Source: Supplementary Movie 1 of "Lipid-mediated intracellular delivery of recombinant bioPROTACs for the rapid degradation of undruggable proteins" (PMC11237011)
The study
The authors build bioPROTACs, fusion proteins that join a target-binding domain (a DARPin) to an E3 ubiquitin ligase domain and are designed to mark a chosen protein for destruction. They package the purified protein, or mRNA encoding it, in lipid nanoparticles, add these to cultured cells, and test what happens to targets such as Ras.

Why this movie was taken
It is the untreated condition in a live-imaging time course that also includes cells given nanoparticles carrying bioPROTAC protein or mRNA. The cells are human 293T stably expressing GFP-KRAS (green), a fusion to Ras, which associates with the inner leaflet of the plasma membrane. They also express the membrane marker iRFP-CaaX, used to outline cells for measurement; only a green channel is visible in the frames supplied. No nanoparticles were added. Single panel, spinning-disk confocal, 40x air objective, one image every 20 min for 12 h; the printed clock is hours:minutes. A scale bar is drawn, but its length in the movie is not stated.

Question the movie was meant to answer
How do the brightness and distribution of GFP-KRAS behave over 12 h in cells left untreated?

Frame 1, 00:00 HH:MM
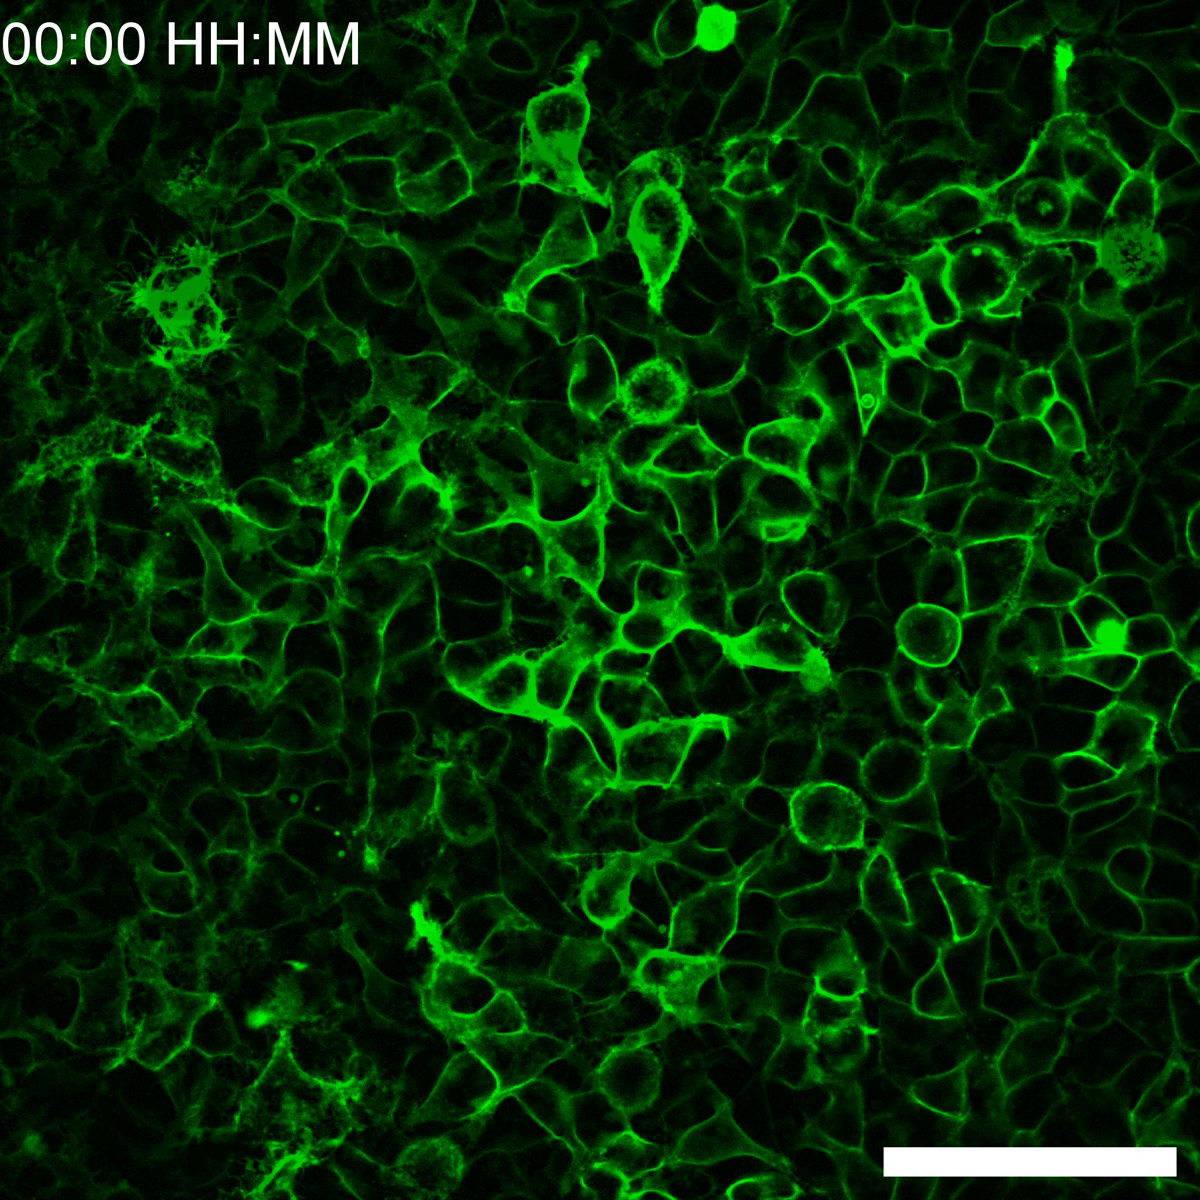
These 293T cells carry GFP-KRAS as a reporter of both Ras amount and location. From other work, Ras is made in the cytosol, farnesylated at its C-terminal CaaX motif, and then held on the inner leaflet of the plasma membrane, where it switches between GDP- and GTP-bound states to relay growth signals. Its level reflects synthesis balanced against slow turnover and dilution by division. A bioPROTAC should tip that balance by bringing a ubiquitin ligase to Ras and sending it to the proteasome; these untreated cells show what GFP-KRAS does without that push.

At the start, the cells form a nearly confluent sheet, and GFP-KRAS lines their borders while most interiors stay dark, so most of the fusion is reaching the membrane. Expression varies widely: strongly expressing cells, some with internal signal as well, sit beside barely visible neighbours. Broad, lacy or spiky patches, mainly toward one side, are probably membrane protrusions or cell surfaces grazed by the optical section. One cell holds a small GFP-KRAS-lined ring, possibly an internalised vesicle. Several cells are round with complete membrane rings, perhaps entering mitosis or loosely attached, and a few compact, very bright bodies may be dying cells; later frames could distinguish these.

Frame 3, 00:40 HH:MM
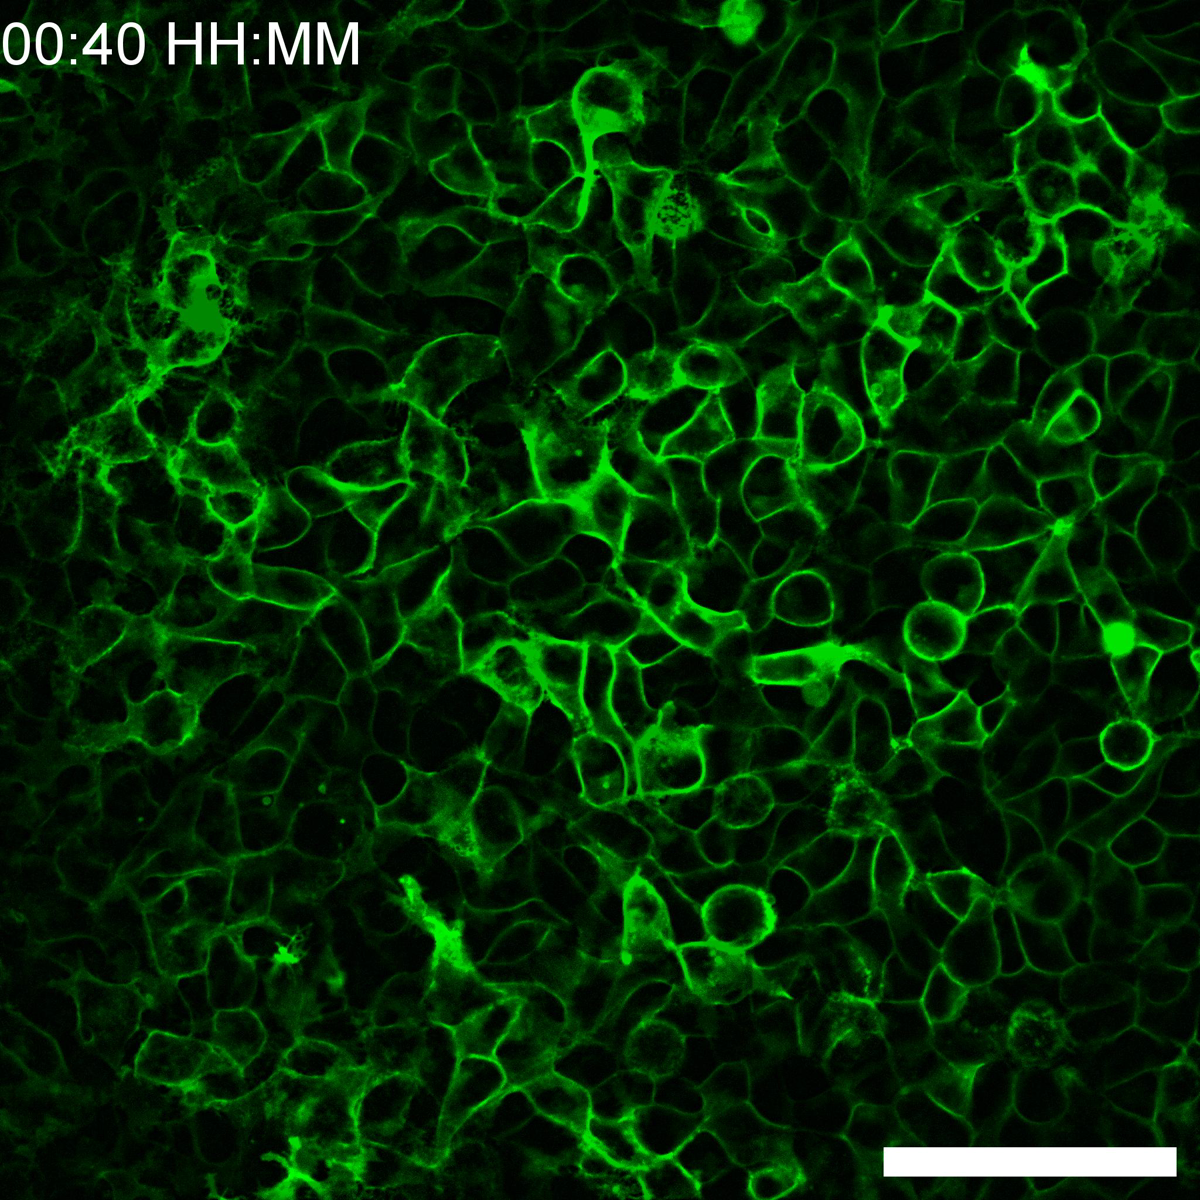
The untreated sheet keeps GFP-KRAS at the plasma membrane while the cells beneath it change shape. Borders stay sharply outlined and most interiors dark, with no sheet-wide loss of signal, so synthesis and membrane delivery appear to be keeping pace with turnover over these 40 minutes.

Two polygonal cells, one near the lower centre and one beside the compact bright body, round up within 20 minutes and remain round. This is probably mitotic rounding, driven in other cells by cortical tension and loosened adhesion, but neither cell shows a cleavage furrow yet, and partial detachment could look similar. Another strongly expressing cell changes from spindle-shaped to round, then becomes a mottled disc; its surface may now be grazed by the section, or it may be vacuolating. An initially round cell near the centre also loses its clear ring, perhaps by respreading or a focal shift.

The small GFP-KRAS-lined ring remains within its moving cell, supporting a lasting compartment.

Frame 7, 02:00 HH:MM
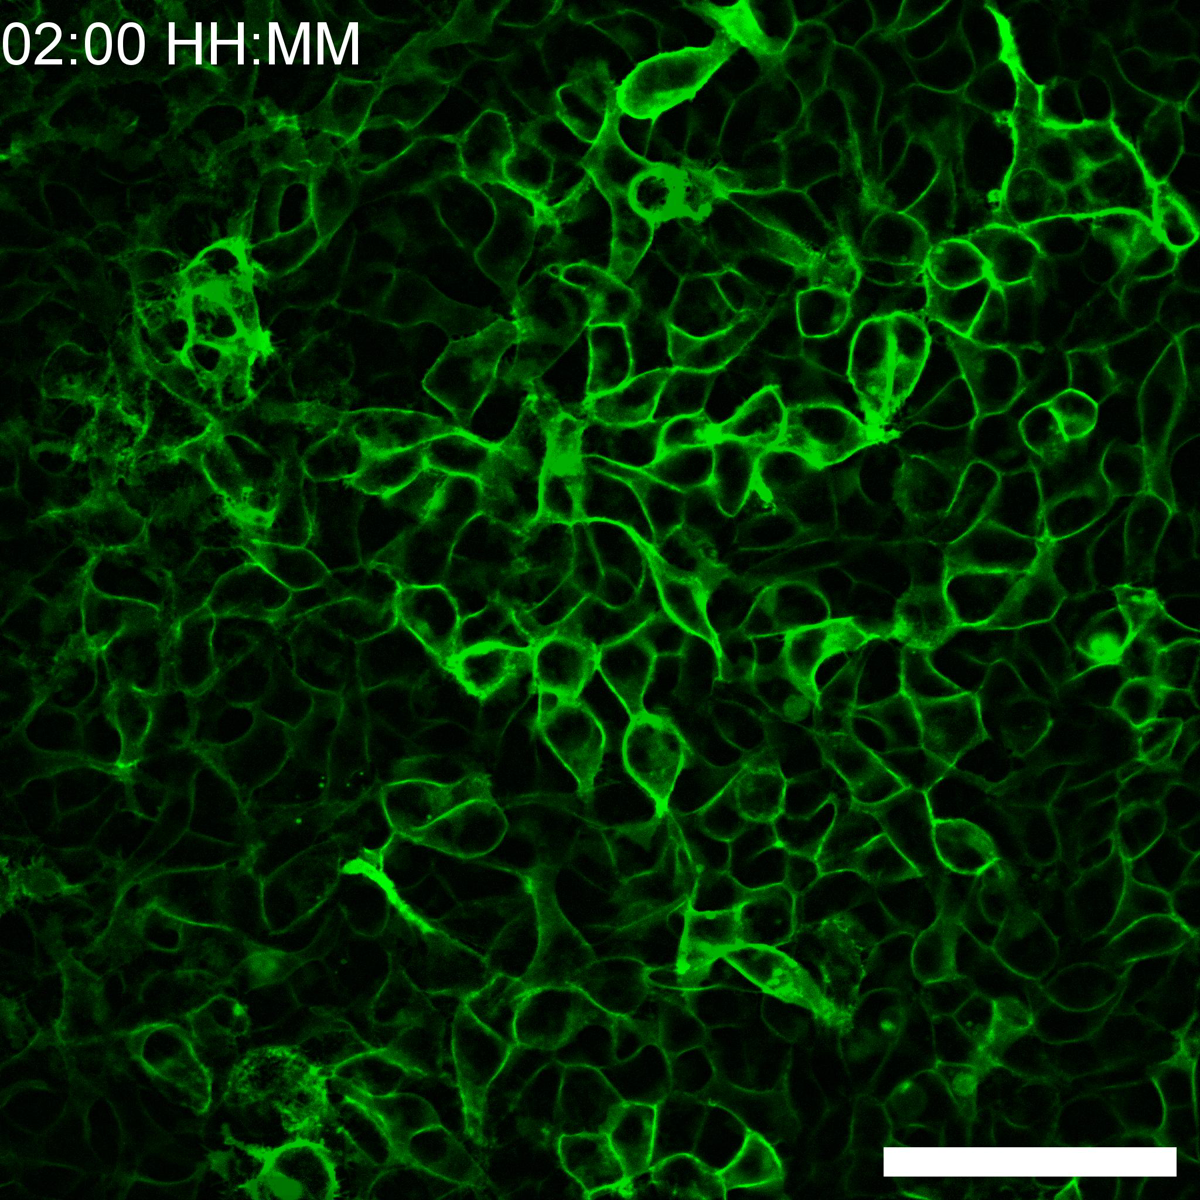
Untreated cells keep dividing and pass GFP-KRAS to their daughters at the membrane. The strongly outlined round cell right of centre is still single at 01:00, but by 01:20 it is two smaller touching rings. Cytokinesis, driven in other cells by an actomyosin ring, therefore finished or nearly finished within one interval. By 02:00 the pair can no longer be picked out as bright rings, probably because the daughters have respread. This supports mitosis as one cause of the rounding. The lower-centre cell, by contrast, loses its ring and respreads as one cell without a daughter pair. Farther right, a two-lobed outline stands out at 02:00, but it is two neighbours that have shared a labelled interface since the start and pressed closer together, not a new division.

The mottled cell fades, then reappears as a ring and by 01:40 as two joined bodies. This weakens simple vacuolation, though division and two adjoining rounded cells both remain possible.

Across the sheet, borders stay labelled and expression stays uneven. Mean signal dips by about 6% by 01:00 and then stops falling, so division splits each cell's GFP-KRAS without depleting the sheet, and synthesis probably offsets dilution and turnover.

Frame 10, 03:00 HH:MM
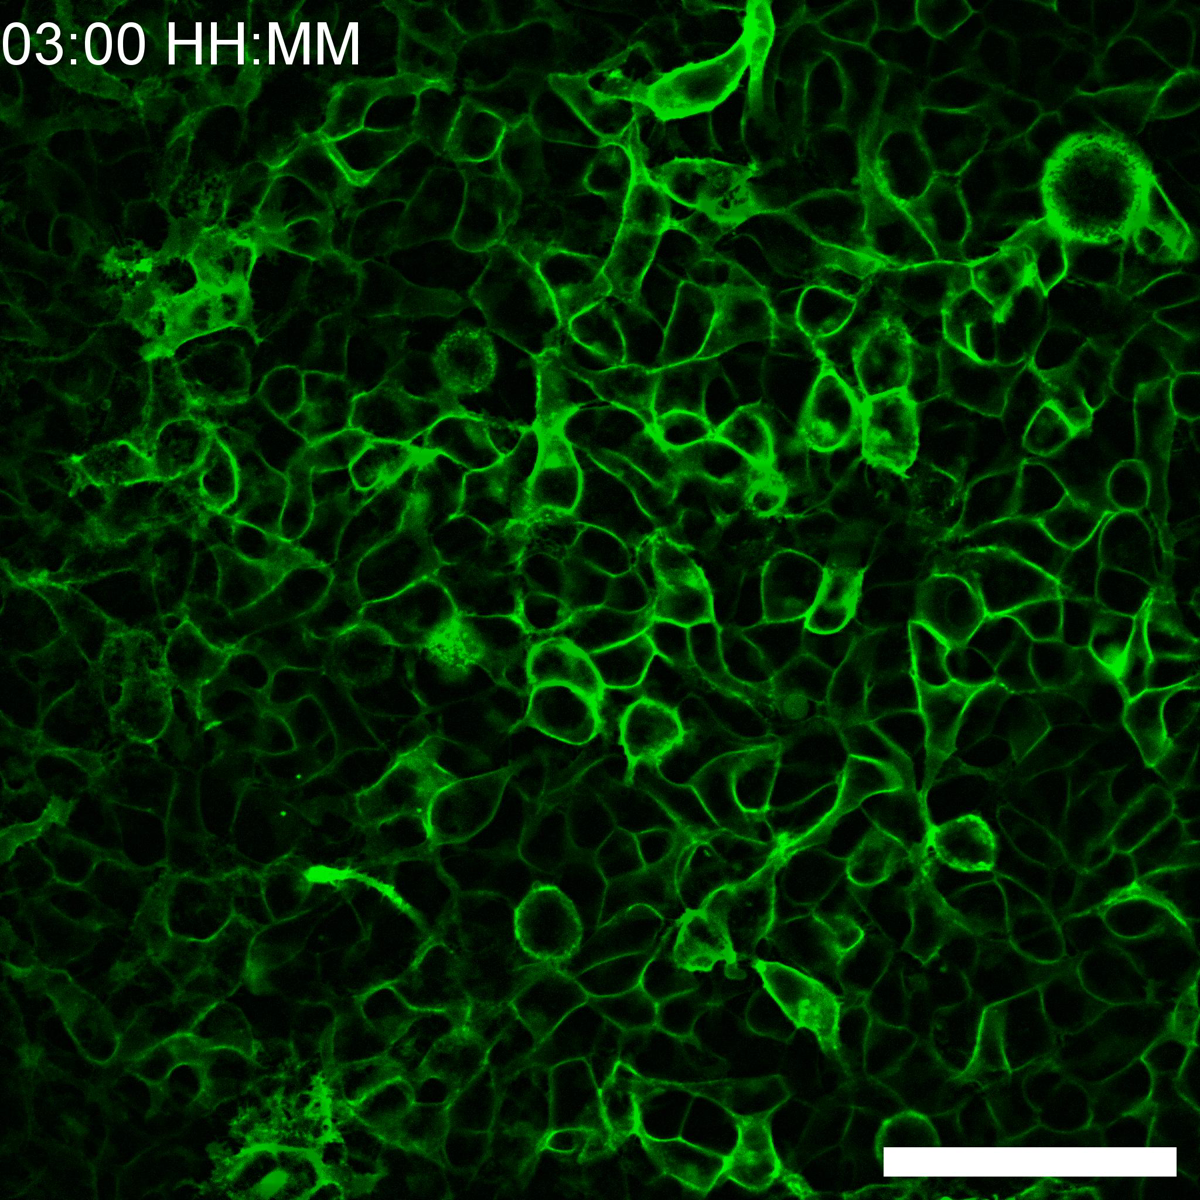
Untreated cells continue remodelling and cycling, and GFP-KRAS stays at the membrane throughout. A large, strongly expressing cell in the upper right, spread around its neighbours at 02:00, pulls its arms into a sphere by 02:20 with one thin tail still attached. It remains round and unfurrowed to 03:00. This is probably mitotic rounding, although detachment is still possible. Its outline is about one and a half times as wide as that of other round cells, so it may be polyploid or fused, as can happen in 293T cultures. Its bright, fuzzy rim may be folded membrane or an obliquely cut surface.

The adjoining pair farther right keeps its GFP-KRAS-lined partition but changes from a compact oval to two angular cells by 02:40, as neighbours do when they shift against each other. In the lower centre, another cell becomes a rounded ring between 02:40 and 03:00. Left of the large cell, two bright neighbours sharing a membrane interface shift from side by side to end to end, so contacts are also rearranging.

Borders remain labelled and most interiors dark, with no sheet-wide decline: KRAS abundance and membrane targeting appear steady at three hours.

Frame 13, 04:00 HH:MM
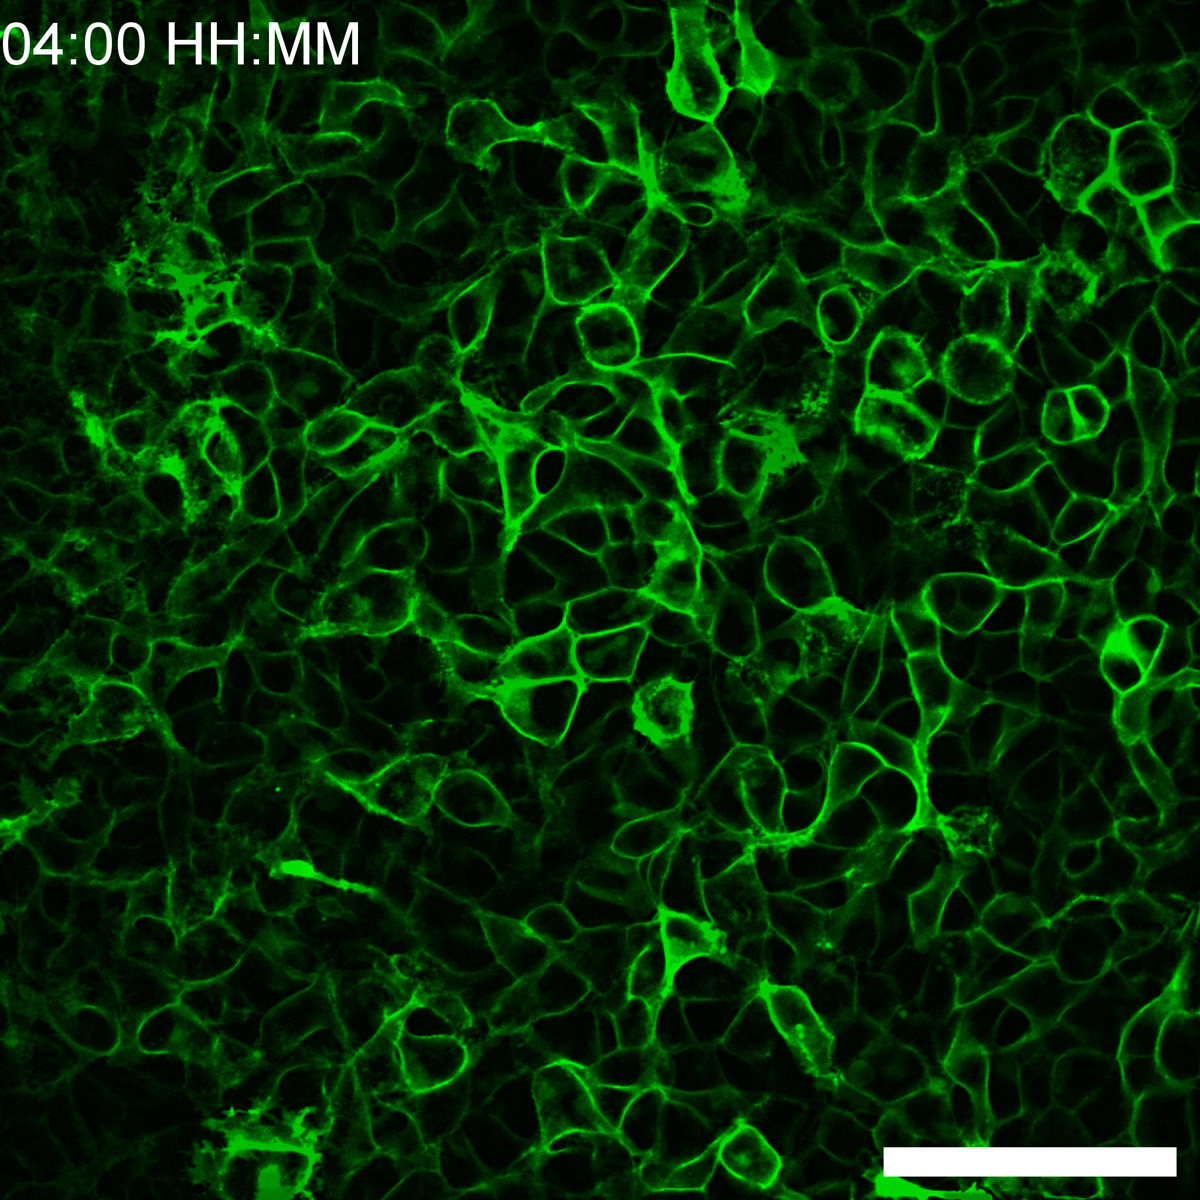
The untreated sheet keeps turning over its shapes, and GFP-KRAS stays at the membrane. The large sphere stays single through 03:20, but by 03:40 a smaller ring and an adjoining elongated cell occupy its place, and by 04:00 these two share a strongly labelled, straight interface. It has probably divided into two daughters lying at different heights, one in clear outline and the other with its speckled surface grazed. The further labelled cell below them was already pressed against the sphere, so it need not be a third daughter. No furrow was caught.

To its lower left, an oval cell rounds up between 03:40 and 04:00, possibly entering mitosis. Below the former sphere, the long-standing pair packs again into a compact oval with a clear GFP-KRAS-lined partition, which shows how two neighbours can mimic fresh daughters. The lower-centre round cell instead shrinks, turns angular and loses its ring without a visible furrow, so rounding alone does not establish division. A pear-shaped neighbour of the bright pair becomes a speckled patch, probably its surface grazed as it spreads or shifts height.

Expression remains uneven, but there is no sheet-wide loss or move into the cytosol, so the KRAS balance appears to hold at four hours.

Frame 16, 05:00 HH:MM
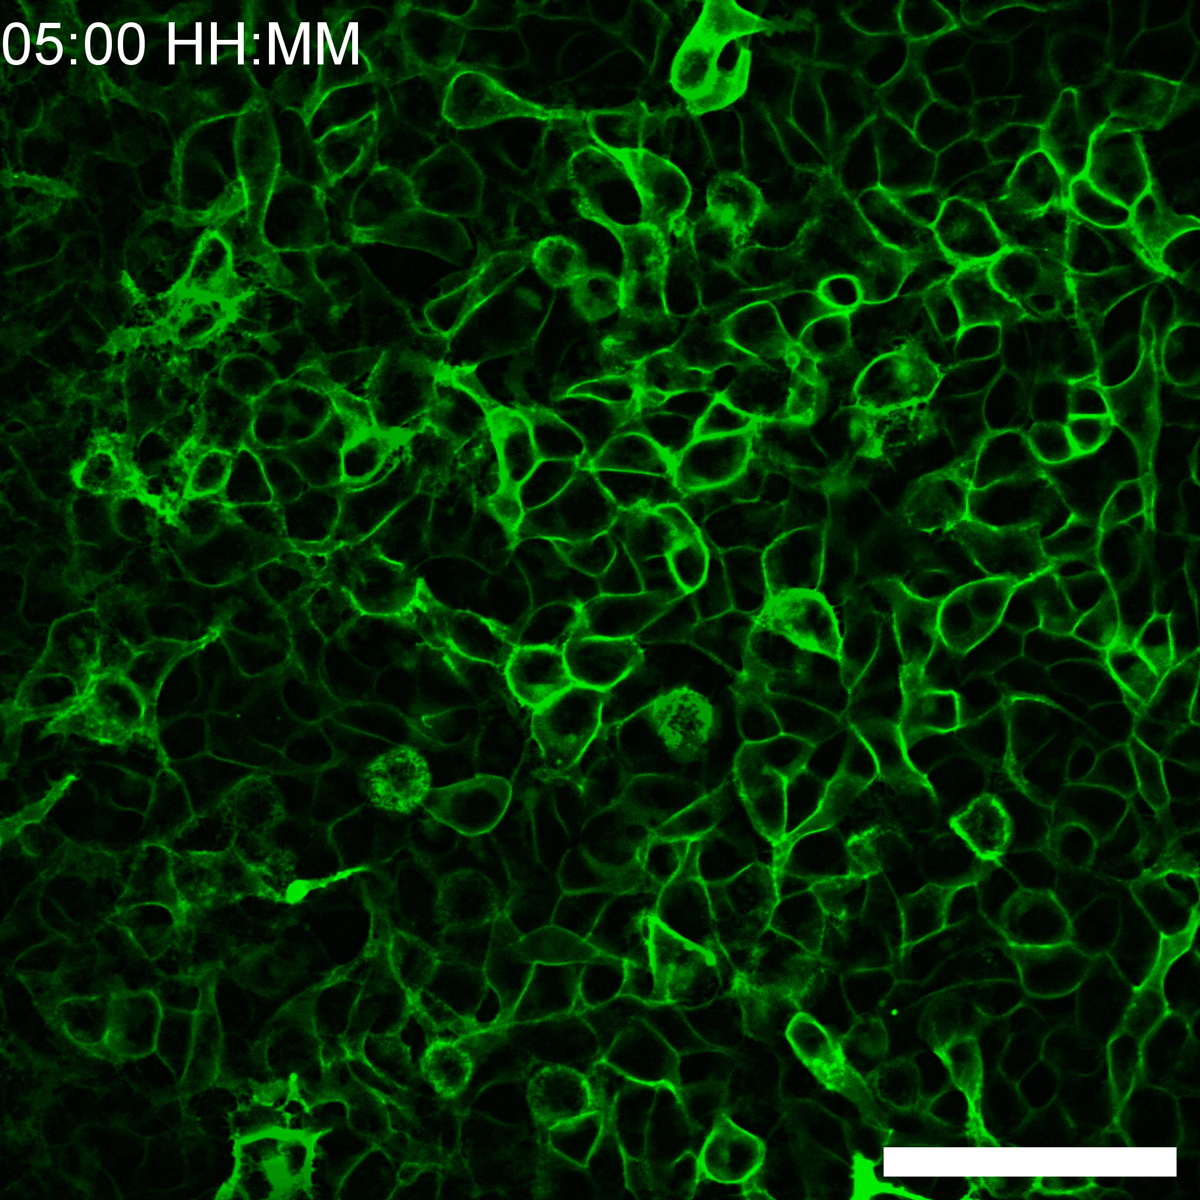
Untreated cells keep cycling, and GFP-KRAS stays at their membranes. Above centre, a polygonal cell rounds up beside an already round neighbour by 04:20, and a lobe shows at its edge by 04:40. By 05:00 two smaller, touching round cells lie where the cell and its lobe were. The neighbour, still faintly visible at 04:40, lies farther off, so division is the better reading, although no furrow is resolved. The partitioned pair farther right becomes more angular and now shares interfaces with other small cells around it, so contacts are tightening there rather than one pair simply respreading.

Left of centre, a spiky cell becomes round by 04:40 and a speckled disc by 05:00; the thick-rimmed cell near the middle does the same sooner. These are probably folded or microvillus-covered caps of rounded cells, although blebbing is possible. Lower right, a speckled patch instead becomes a clear ring, supporting surface grazing there.

Borders remain labelled, with no sheet-wide loss. The strongly expressing cell at the top shows diffuse interior signal around dark compartments, perhaps nuclei or vacuoles, but such cells remain exceptions.

